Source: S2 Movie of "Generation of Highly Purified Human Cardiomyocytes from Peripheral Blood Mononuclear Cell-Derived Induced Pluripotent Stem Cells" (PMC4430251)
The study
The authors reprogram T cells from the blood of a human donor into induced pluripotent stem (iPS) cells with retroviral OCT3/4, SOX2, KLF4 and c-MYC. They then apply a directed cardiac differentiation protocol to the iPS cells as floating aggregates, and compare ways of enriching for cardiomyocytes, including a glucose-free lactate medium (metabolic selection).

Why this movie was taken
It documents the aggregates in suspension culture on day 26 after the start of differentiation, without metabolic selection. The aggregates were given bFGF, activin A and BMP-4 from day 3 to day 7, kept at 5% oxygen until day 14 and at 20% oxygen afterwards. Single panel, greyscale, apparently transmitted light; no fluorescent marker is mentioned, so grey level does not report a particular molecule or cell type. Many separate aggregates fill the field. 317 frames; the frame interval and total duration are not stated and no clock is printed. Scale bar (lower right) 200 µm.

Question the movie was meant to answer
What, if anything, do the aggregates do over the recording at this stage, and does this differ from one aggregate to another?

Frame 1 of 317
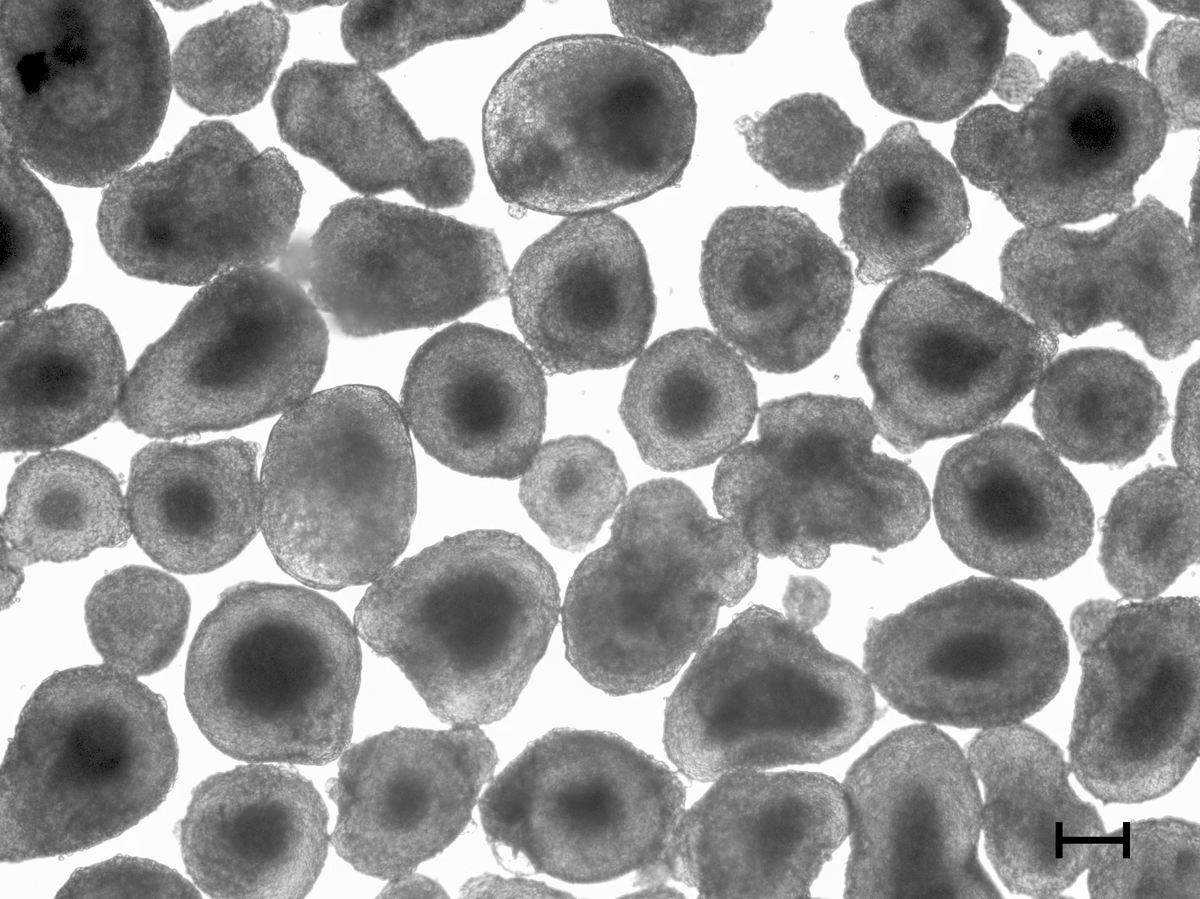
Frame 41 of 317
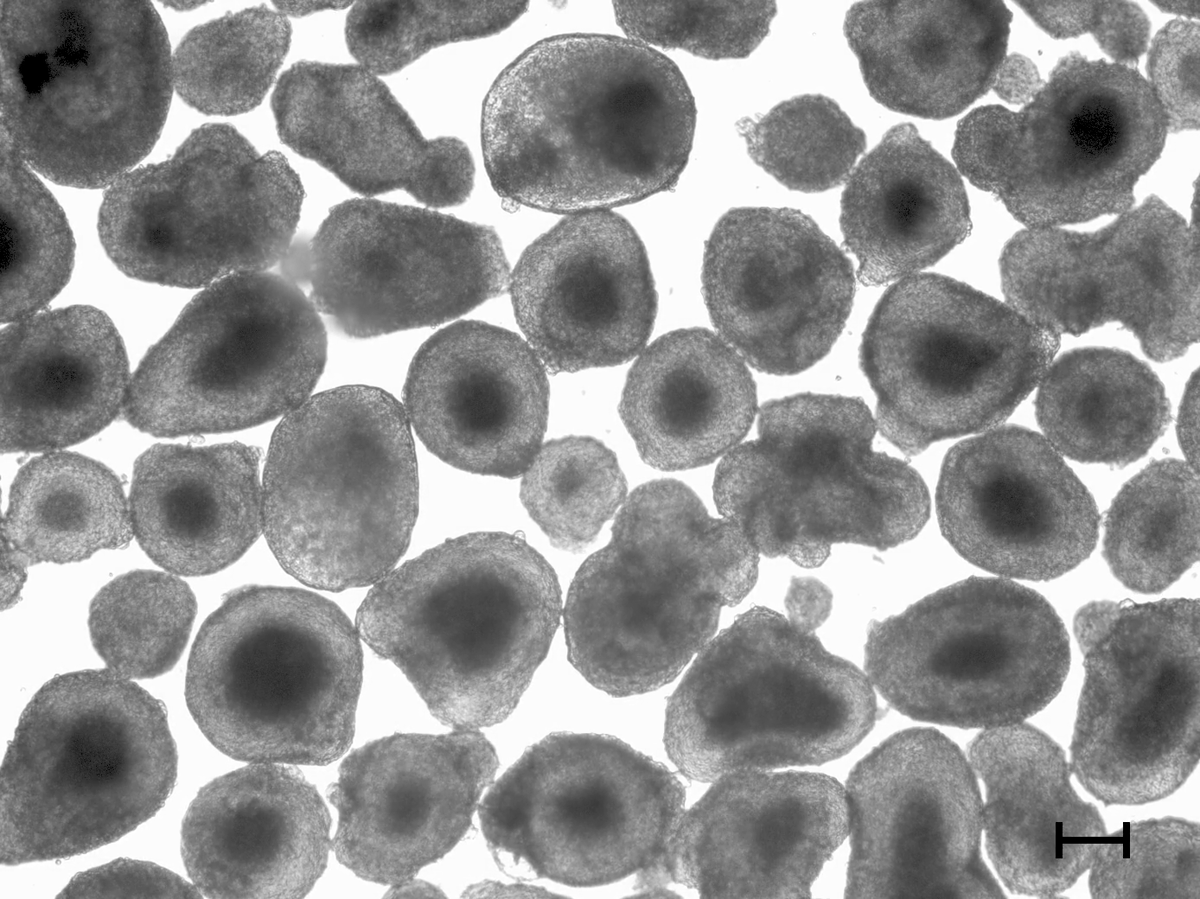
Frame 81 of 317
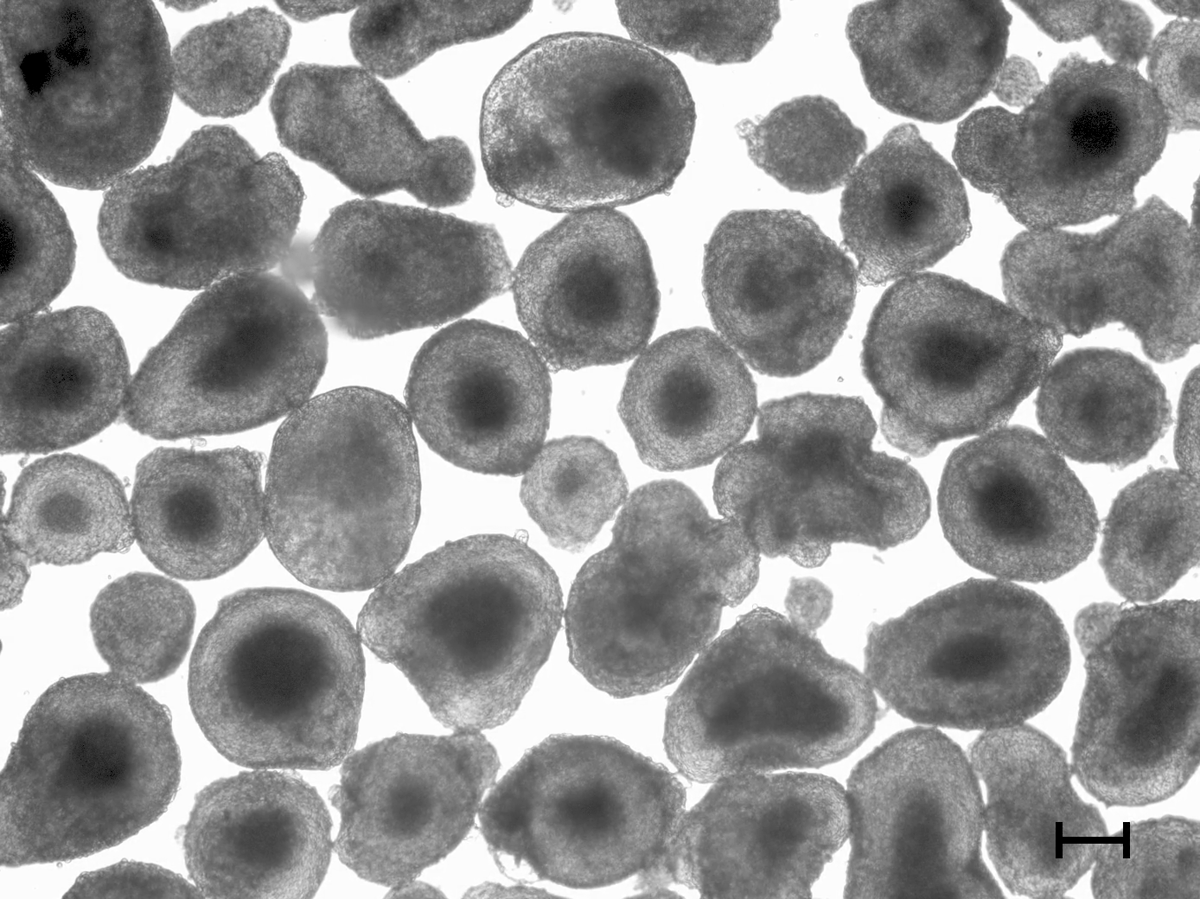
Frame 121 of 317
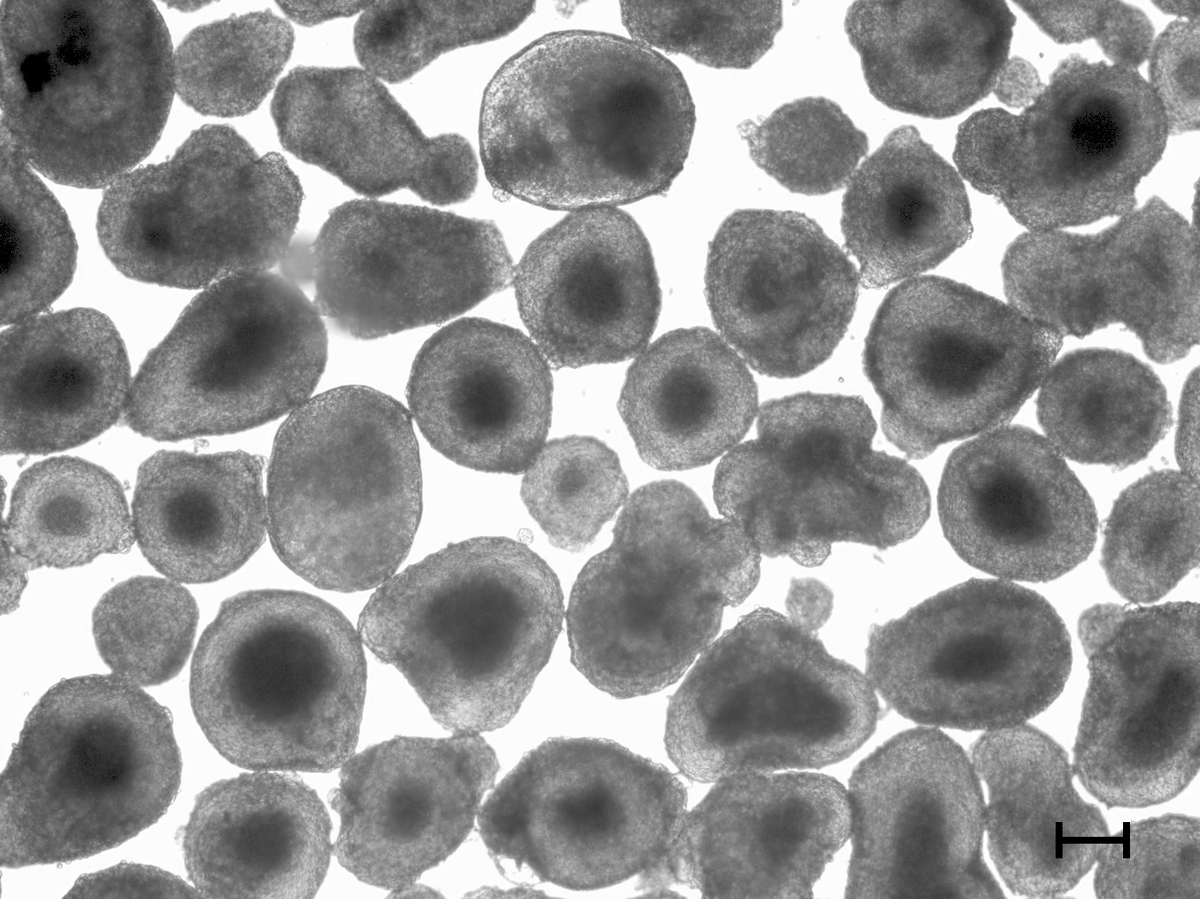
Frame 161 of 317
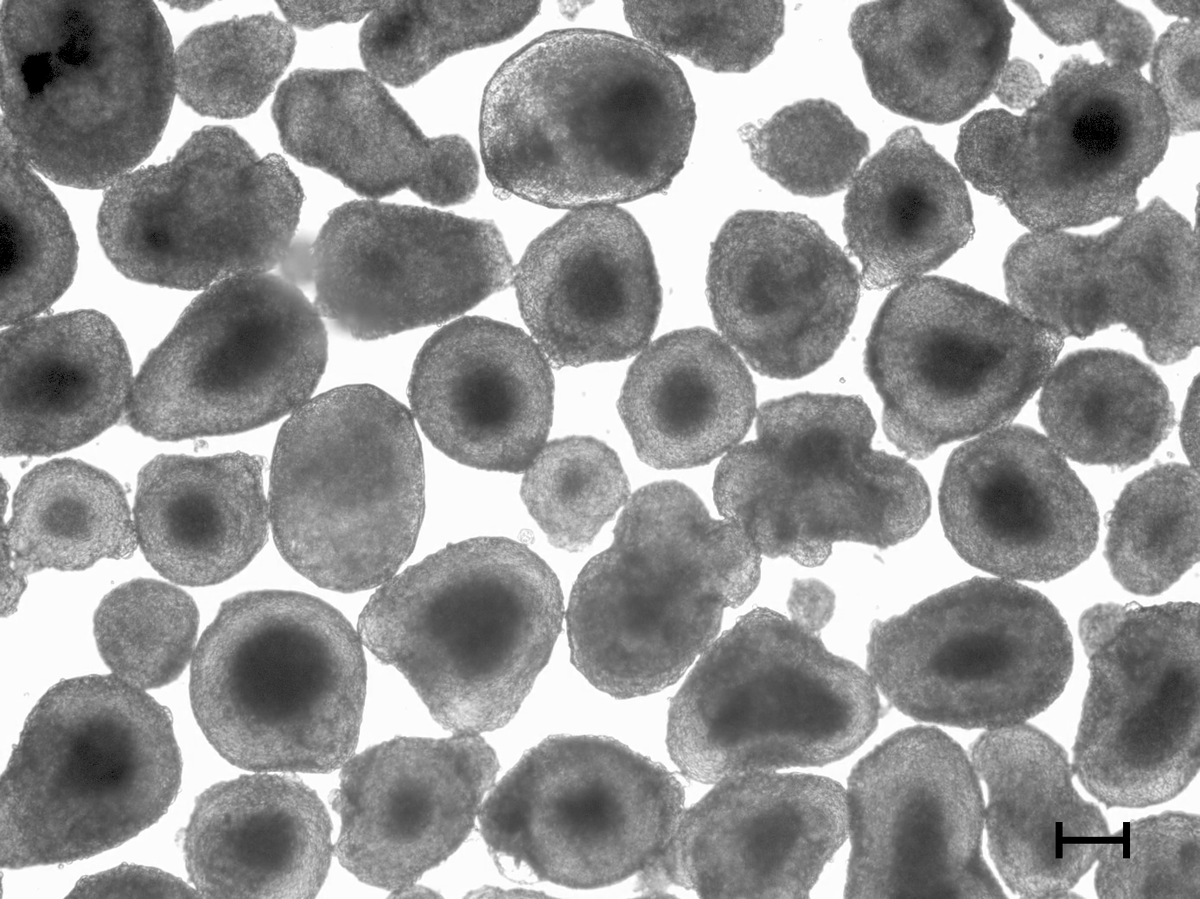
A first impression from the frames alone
Many pacemakers slow during one short recording while others in the same dish hold their rate. Seen: the upper-right aggregate's interval grows from about 20 to 54 frames, the teardrop's from about 22 to 100, and the deposit-bearing one's from 22 to 41 before it stops near frame 209. The aggregate beneath the broad-cored one keeps about 21 to 23 frames once it restarts, so a changing frame rate cannot explain the slowing. Established: spontaneous cardiomyocyte rate depends on temperature. Inference: cooling or a pH shift after leaving the incubator could slow most tissues, but the steady ones would then need less sensitive pacemakers, possibly reflecting different mixtures of pacemaker-like and working cardiomyocytes. Single-aggregate fatigue is an alternative.

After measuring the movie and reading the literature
Many beating clumps slow; most contractions don't lengthen
In one short recording 13 of 24 beating heart-cell clumps ended with waits between beats more than one and a half times longer than at the start and 3 fell silent, while a few neighbours kept nearly the same pace; in most of the slowing clumps the contraction itself stayed about as long, and the cause is untested.

The cause of this slowing cannot be tested in the movie: no temperature, gas, handling time or frame interval is recorded. What can be measured is which aggregates slow and what happens to each contraction.

Optical flow per aggregate gave clean beat trains, and the first reader's numbers largely hold. The upper-right aggregate goes from about 21 to 54 frames between beats; the deposit-bearing one from 22 to 42, then silence after frame 207; the elongated one from 19 to 60. The teardrop keeps 21-23 and then jumps to 54 and 104. The aggregate beneath the broad-cored one restarts at frame 146 with intervals of 13 and 18 before settling at 21-23.

Of 24 aggregates, 13 ended more than 1.5-fold slower, 5 stayed within 25% and 2 resumed after long pauses; 17 beat more in the first half, 3 more in the second. Three of 24 fell silent. Only one, below8, showed no trend throughout, so steady neighbours are few, but enough to exclude changing playback speed.

In 8 of the 12 slowers measured, twitch width stayed within about 12%; three lengthened (q, p1, LL) and one shortened. The mean was 1.06 +/- 0.06 while intervals grew 2.85-fold, and a computed 1.2-fold stretch was recovered. Amplitude did not fall. Mostly the wait lengthens, not the beat. Gaps were empty of beat-sized motion in 4 of 7 aggregates tested; three had small deflections, so hidden foci remain possible.

This argues against cooling as the main cause, since in hiPSC cardiomyocytes the waveform scales roughly with the period as temperature changes. A pH, gas or light effect remains open.

Day-39 floating aggregates also slow, mildly, in 7 of 7 with enough beats. Plated layers do not, but those clips are too short to be a strong control. Cultures had been on an orbital shaker, and drift is somewhat faster at the start. In mouse monolayers, stretch raises rate about twofold for seconds. My inference, at about 40%, is relaxation after handling over an intermittent pacemaker rhythm. Against it: several aggregates slow only after frame 130-170, others restart unprompted, and drift in the day-39 movie does not fade in step. Independent bursting is the main rival.

Different pacemaker-cell mixtures, as first proposed, cannot be tested. The source passages and figures I read say only that the aggregates beat. This is a new case of known behaviour, in one dish, with a twitch measurement that narrows the causes.

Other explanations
1. Intrinsic bursting and pausing in each aggregate, with no common cause (about 25%). For: late restarts in b3, LL, lobed, mid; deceleration within b3's burst; unsynchronised silence; late onsets. Against: 17-to-3 bias to the first half, and the same direction in 7 of 7 in S1. One dish per age, so a shared cause is not proven.

2. pH, CO2, oxygen or light (about 15%). For: no control is stated for the movies in the passages read. Against: only that amplitude is kept; not testable here.

3. Cooling, the first reader's inference, as main cause (about 10%). For: hiPSC-CM rate falls linearly with temperature, slopes vary and beating stops near 20.7 C; 3 of 12 slowers did lengthen their twitch (q, p1, LL). Against: in that study the waveform scaled roughly with the period from 24 to 36 C, while here width grew less than the interval in 12 of 12 and stayed within about 12% in 8. That paper tested attached cells of one lot, so transfer to aggregates is an inference; small cooling as a contributor is not excluded.

4. Contractile fatigue (under 5%): amplitude late/early 1.07, n = 16. Fatigue of the pacemaker itself is not excluded.

5. Exit or conduction block in some aggregates (about 5%). For: TR goes from 17-20 to 36 and 40, near a doubling; the teardrop from 23 to 54 and 104; w and q show small deflections in gaps. Against: no beat-sized motion in 4 of 7 gaps tested. A focus that moves little tissue would be missed.

6. Frame rate or compression (under 2%): below8 is steady, twitch width is kept.

7. Passive tugging: real for weak traces (bump and r15 follow the upper-right aggregate), left out of counts.

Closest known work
Nearest opened: PMC9541716, murine cardiomyocyte monolayers. Same: beat rate raised by stretch (median about 2-fold) and less by release, decaying in seconds, varying between preparations, with spontaneous excursions. Differs: imposed measured strain, attached mouse cells, no slowing to silence in the parts read.

PMC10098744 (opened), hiPSC-CM rate against temperature. Same: uneven slopes and stopping. Differs: waveform scales with period, unlike here.

PMC6773847 (opened), beat rate variability in human embryoid bodies at 37 C under drugs. Same: aggregate beat variability. Differs: drug-induced, controlled conditions.

Not opened, search results only: PMC8178324, PMC5618030, PMC8382116.

Left as new: a within-recording count, across 24 human aggregates in one dish, of very unequal slowing with little change of twitch width. I found no paper reporting that, but the search covered only titles and abstracts of open papers.

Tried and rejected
Automatic segmentation merged touching aggregates; hand-placed ellipses used instead. p2, t16, sm and b5 were left out of population counts because of drift or tugging (ll also out of the 23-aggregate bins). A displacement-magnitude FWHM was noisy (0.99, SD 0.25) with unusable fall times, so interpolated PC1 widths with a stretch control were used; a coarser width gave 1.00, SD 0.11, in 22 aggregates. False beats from 12-frame spikes, contractile fatigue, frame-rate change and cooling alone were rejected. Pacemaker cell type (HCN4, chamber identity) cannot be tested here.

